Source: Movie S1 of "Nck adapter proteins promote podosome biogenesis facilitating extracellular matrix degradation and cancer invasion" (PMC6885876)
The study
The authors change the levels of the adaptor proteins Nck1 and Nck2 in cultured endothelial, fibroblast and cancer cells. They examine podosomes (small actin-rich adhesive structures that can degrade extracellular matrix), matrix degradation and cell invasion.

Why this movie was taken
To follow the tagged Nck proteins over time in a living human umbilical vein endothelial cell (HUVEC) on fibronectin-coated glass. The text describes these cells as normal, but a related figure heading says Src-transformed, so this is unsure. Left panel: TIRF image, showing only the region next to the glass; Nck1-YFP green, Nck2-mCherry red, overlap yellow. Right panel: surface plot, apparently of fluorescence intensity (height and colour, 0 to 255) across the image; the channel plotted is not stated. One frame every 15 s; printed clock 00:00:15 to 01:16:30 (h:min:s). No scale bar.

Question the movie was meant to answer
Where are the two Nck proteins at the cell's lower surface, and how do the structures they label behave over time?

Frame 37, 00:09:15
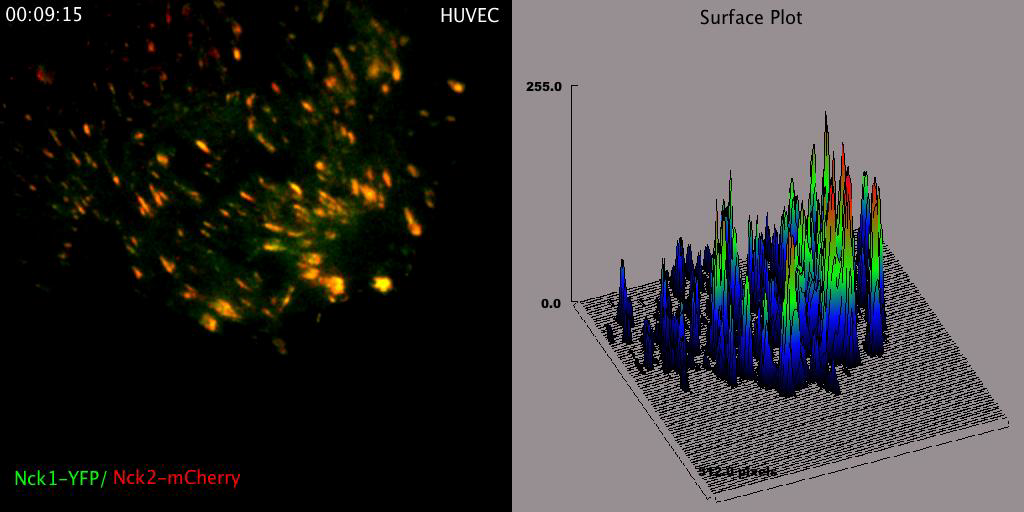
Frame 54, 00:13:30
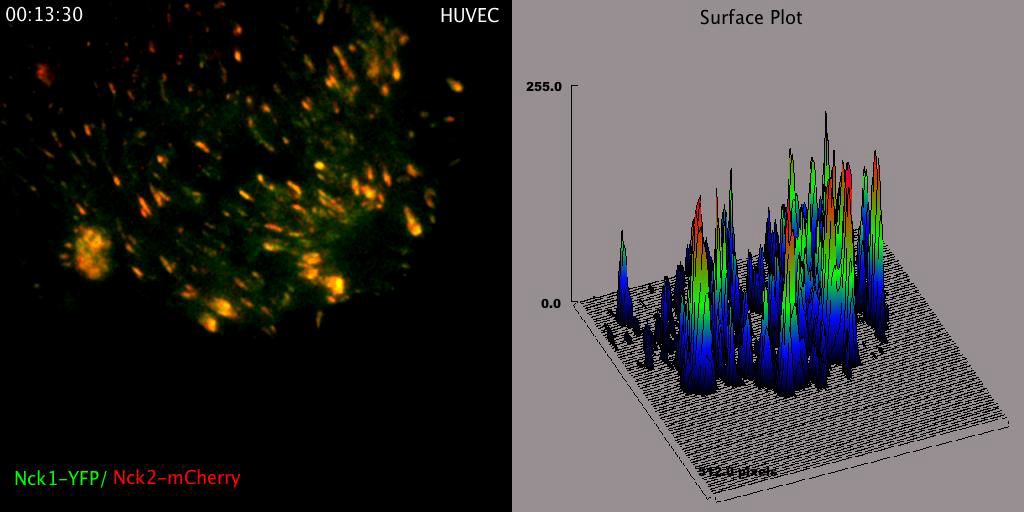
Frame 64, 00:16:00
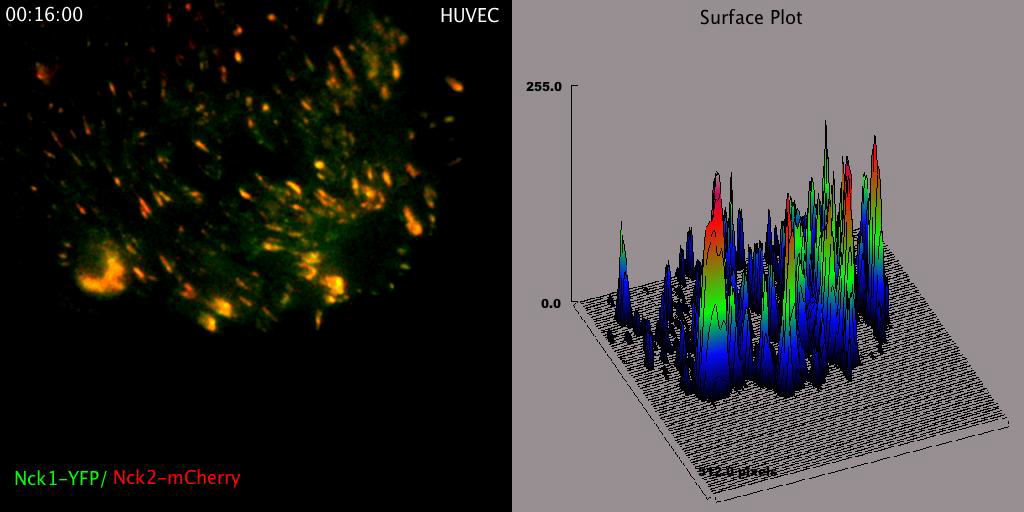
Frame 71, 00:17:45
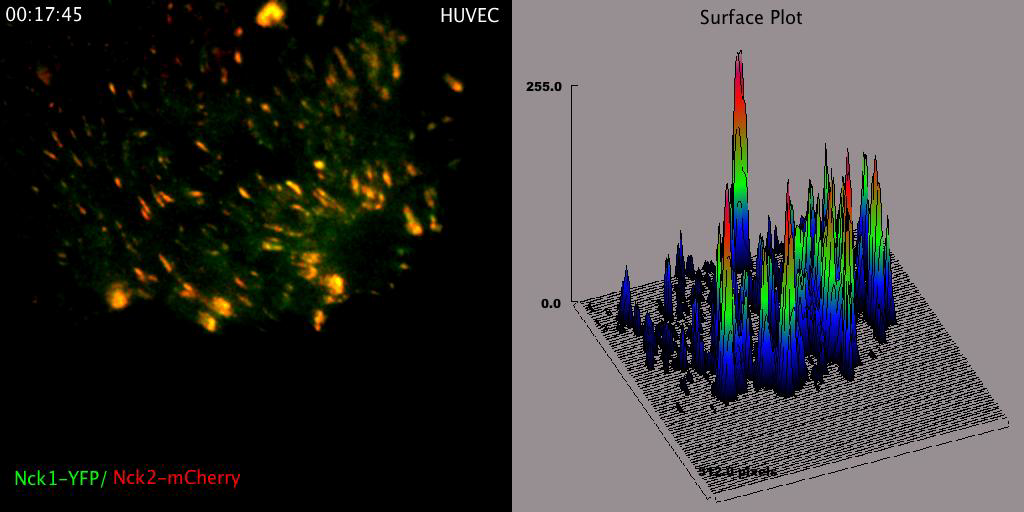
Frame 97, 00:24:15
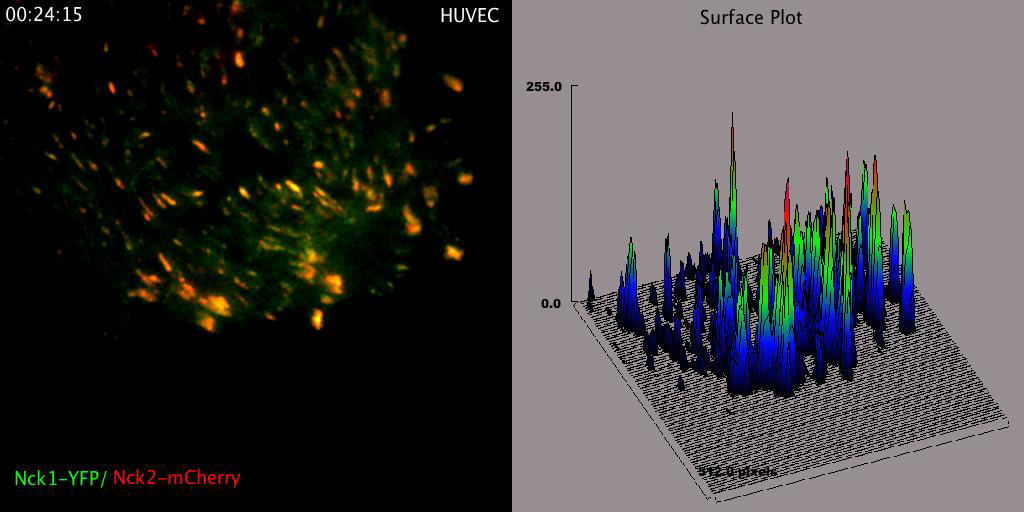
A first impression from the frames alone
The cell appears to re-use the same spots to start rosette-like assemblies, with gaps of roughly 20 to 50 minutes. Seen by eye: the large ring starts (about 57:30-59:00, frames 230-236) almost exactly where the first crescent shrank and vanished (frames 27-35). The upper-edge assembly of about 51:30 (frame 206 on) starts where the 16:15-24:15 one formed. The focus that makes a small C near 59:00-1:01:00 lies within about one assembly width of the 27:15-37:15 assembly. Between episodes these spots carry little Nck. Inference: something other than bound Nck may mark the spot, such as residual integrin or matrix change, membrane curvature, a topographic feature, or a local kinase or lipid pool. The notes describe each episode separately and do not point out the shared positions. The upper side may simply be the only permissive area, so chance overlap must be excluded.

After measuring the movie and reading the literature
One invasive ring restarts at its old spot
In one blood-vessel cell, one of three later ring-shaped adhesive structures began within a fraction of a micrometre of where an earlier ring had begun about 36 minutes before, but a small ordinary adhesion had returned to that spot first, and one such match could be luck.

The claim is that this endothelial cell restarts podosome rosettes at remembered places. The tests that would show why (imaging integrin, matrix or lipids at the spot, in more cells) cannot be run on this material, so memory is untested. What can be checked is position, and there one of three claimed pairs is exact, one is loose and one fails.

At the upper edge, rosettes that began at frames 59 and 202 grew from points 0.7 pixel apart after drift correction, about 0.1 µm on my estimated scale. The offset to a neighbouring punctum also agreed within about a pixel, which excludes stage drift. The first rosette moved away before dying, so the second was not regrowth of its remains. But the spot was not free of Nck throughout: a small Nck1/Nck2 punctum returned about 13 minutes before the second ignition.

The large ring is a different relation: it began 5 to 9 pixels from where an earlier crescent had shrunk away about 48 minutes before, roughly a micrometre. The small C began 23 pixels from its predecessor's start, as chance would give (p=0.26).

How surprising is the exact match? Very, if rosettes may start anywhere in the zone they occupied (p=0.0008; joint p for all three 0.0005). Much less if they can start only at adhesion puncta already present: 1 of 31 puncta lay at an earlier start, so about 0.03 for this rosette and about 0.09 over three. The pairs were also picked after viewing. Two of three earlier starts were not re-used, and none of four cells in two other movies showed a clear restart, though that is a weak comparison.

Ordinary adhesion puncta themselves returned near older ones more often than random points would (44% against 9% within 3 pixels), with some inflation from faint puncta flickering across threshold. The plainest reading is that a rosette ignited from a punctum that had come back. Against this, five of six starts had a punctum only one or two frames beforehand, and start sites were no richer in earlier puncta than random points.

Return of podosome cores to the same location is known in dendritic cells, on lasting integrin arrays, and dorsal ruffles reappear at fixed positions. The source paper shows the large ring in Fig S2 and this cell in Fig 1B, and describes de novo formation, fission and fusion; I found nothing on re-used positions. What remains is one exact restart in one cell: real as a position match, unexplained, and a modest new case of a known behaviour.

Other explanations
(1) Chance within a permissive area, plus picking matches after viewing. For: Site 3 p=0.26; with starts limited to existing puncta the Site 2 match is about 1 in 31, about 0.09 over three starts; no clear repeat in 4 other cells. Against: 0.7 px is unlikely for free placement (p=0.0008), and Site 1 is p=0.02-0.04. About 0.3.
(2) A mark left by the earlier rosette (matrix, lipid or kinase). For: place and delay fit. Against: two of three earlier starts were not re-used; nothing imaged. About 0.1.
(3) Fixed substrate or membrane feature. For: position constant relative to a neighbour. Against: no direct evidence, not separable here. About 0.15.
(4) Drift, spliced or repeated frames: excluded by drift, frame differences and the neighbour vector. Dim persistence of one structure at Site 2 below the display cut-off is not excluded.

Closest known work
Nearest: PMC4179490 (passages opened), dendritic-cell podosomes: long-lived beta2 integrin arrays host repeated actin cores, with about 17% of sites seeing cores return to the same location. Same: a place is re-used after its structure is lost. Differs: single cores (about 3 min) inside a persisting cluster, integrin imaged. Left as new here: a whole endothelial rosette restarting at one site after tens of minutes, n=1 exact pair.
PMC4289068 (passages opened): circular dorsal ruffles start from points and reappear at the same position, typically every 5-6 min; different, dorsal structure.
PMC5765046 (passages opened): rosettes form de novo or by fission in Src-transformed fibroblasts; position re-use not in the passages read.
PMC3206032 (passages opened): adhesive ventral actin waves; no re-used start site in the passages found.
PMC6401089 (abstract opening only): phosphatidic acid microdomains as podosome platforms.

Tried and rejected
Drift or splicing. Site 3 as a true shared start. Empty spots throughout the gap (Site 2 punctum from frame 148-150). Seeds enriched for earlier puncta: no. A per-pixel on/off/on detector found Sites 1 and 2 in the main movie plus two small patches beside Site 1; Site 1's flag reflects overlap of the moving bodies, not start points. In the other movies it found one small patch in the Src+Nck2 cell. The Src-alone panel shifts about 35 px; re-run after alignment it still found nothing at a 15 min gap, and two small patches (44 and 80 px) near the lower right at a looser 10 min gap, which I did not inspect. A late faint start near (69,76), frame 292, was left out as unclear; it lies about 11 px from where the small C ended.

